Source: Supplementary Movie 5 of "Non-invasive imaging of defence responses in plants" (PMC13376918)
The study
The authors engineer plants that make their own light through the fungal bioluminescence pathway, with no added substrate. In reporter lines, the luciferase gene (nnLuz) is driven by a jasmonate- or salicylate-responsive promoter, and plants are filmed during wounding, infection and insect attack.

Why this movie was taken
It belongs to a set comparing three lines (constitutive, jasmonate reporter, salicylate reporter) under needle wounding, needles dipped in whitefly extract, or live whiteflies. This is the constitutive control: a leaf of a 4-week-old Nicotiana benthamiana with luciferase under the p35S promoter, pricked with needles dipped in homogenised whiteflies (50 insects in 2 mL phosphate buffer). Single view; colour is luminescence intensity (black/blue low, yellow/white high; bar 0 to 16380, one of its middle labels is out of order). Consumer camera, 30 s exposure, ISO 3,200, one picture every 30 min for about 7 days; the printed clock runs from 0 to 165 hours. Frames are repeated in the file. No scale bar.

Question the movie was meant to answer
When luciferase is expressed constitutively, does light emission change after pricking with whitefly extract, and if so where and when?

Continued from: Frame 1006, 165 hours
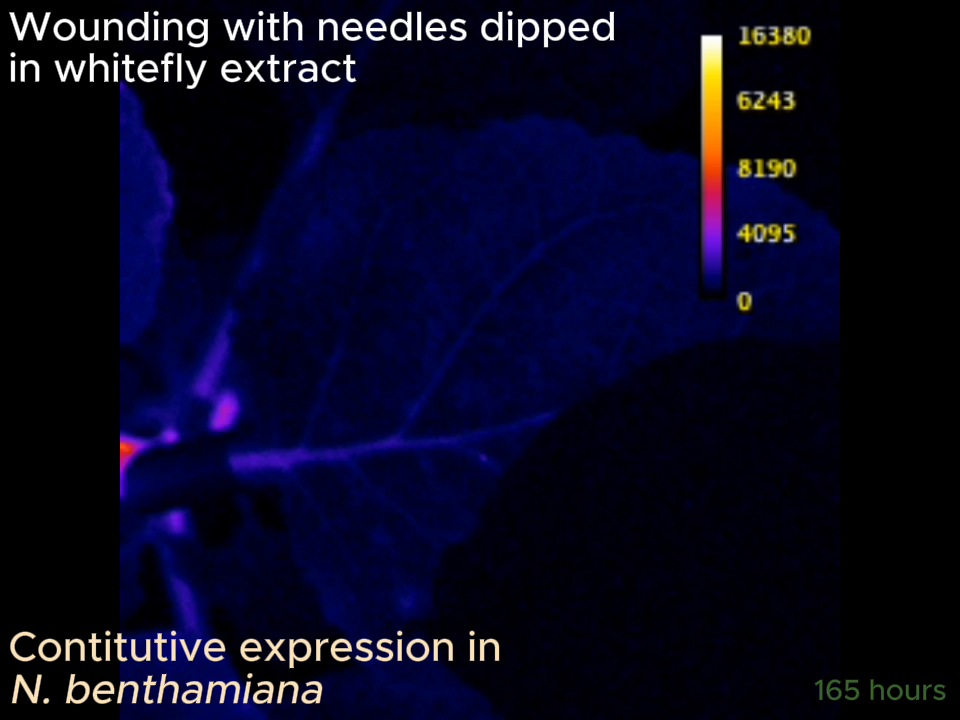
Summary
This *N. benthamiana* leaf makes its own light from caffeic acid, converted via hispidin to the luciferin that nnLuz oxidises. With p35S driving luciferase, light reflects precursor supply, oxygen, reductant and cell survival as well as expression. At 0 hours the punctures are dark where cells were crushed or lost, without bright rims. The dark patches shrink within hours; surviving neighbours glow about 5% above the blade by about 4 hours and 10-15% from 15, probably because wounding raises phenylpropanoid flux. Beside three wounds, cells go dark at about 8-16 hours and then recover. The collars stay narrow and hold while the blade fades, so they lead by a fifth or more at 75-85 hours. Most lose over half their absolute excess by 95 and are faint by 115; one lower-margin site keeps a trace to 165.

The blade brightens by about 20% to a peak near 15 hours, then runs down to about an eighth of its starting light in daily waves, with peaks or shoulders near 15, 39, 63, 88, 111, 136 and 160 hours. The upper blade and a probable bud partly recover after a slight leaf shift at 117 hours. Two other constitutive plants, one never pricked, follow nearly the same course, so a clock or room rhythm plus ageing or failing carbon supply is likelier than wound damage. Dark centres do not lastingly spread. Near 130 hours the leaf shifts abruptly without an obvious light response.

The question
Yes, light emission changes after pricking, but locally. Cells bordering many punctures brighten faintly by about 4 hours and clearly by 15-20, outshine the blade to about 85, and lose most of that excess by 95-115. The frames at 0, 20 and 60 hours show the response appearing and persisting; those at 95 and 165 show it fading. No wave spreads along the veins. The blade's early rise and long decline need not come from pricking, since an unpricked constitutive leaf carrying whiteflies does the same. The clean-needle constitutive movie shows collars too, clear only from about 35-42 hours around larger holes, so extract is not required; whether it speeds the response cannot be told from one leaf each with unequal wounds. The movie answers clearly where and when, but only partly why: it cannot separate precursor supply from wound-sensitive p35S activity.

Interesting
1. The leaf's light cycles with a period of about 24 hours over about seven cycles, nearly in step with two other plants. In duckweed, 35S-driven luciferase also cycles, apparently through conditions of the luciferase reaction rather than enzyme amount (PMC12235419), whereas detached petunia flowers with 35S:Luz lacked the evening rise given by a rhythmic promoter (PMC7164954). Confidence is high for the pattern, low for its cause. Test: film in constant conditions after shifting the light cycle, with sugar and caffeic acid measurements.

2. Wounds respond unequally: the lower-margin site, where a patch of cells first went dark and recovered, outlasts the others, while the large spot near the tip never gains a rim. Transient dark patches also appear around clean-needle wounds. Stress that cells survive may prolong the response; extract dose, damage depth or tissue age could also explain it, and the rimless spot may be an older hole. Confidence is high for the difference, low for the reason. Test: calibrated punctures with measured extract or buffer, oxygen imaging, PAL transcripts and lignin staining.

3. The node and probable axillary bud stay brighter than the mature blade, and the bud brightens by about a third from about 63 to 74 hours while the blade fades, suggesting better carbon or phenylpropanoid supply in growing tissue. Confidence is moderate, because overlap changes and tissue thickness contributes. Test: feed caffeic acid or sucrose, and quantify luciferase and caffeic acid in both tissues.

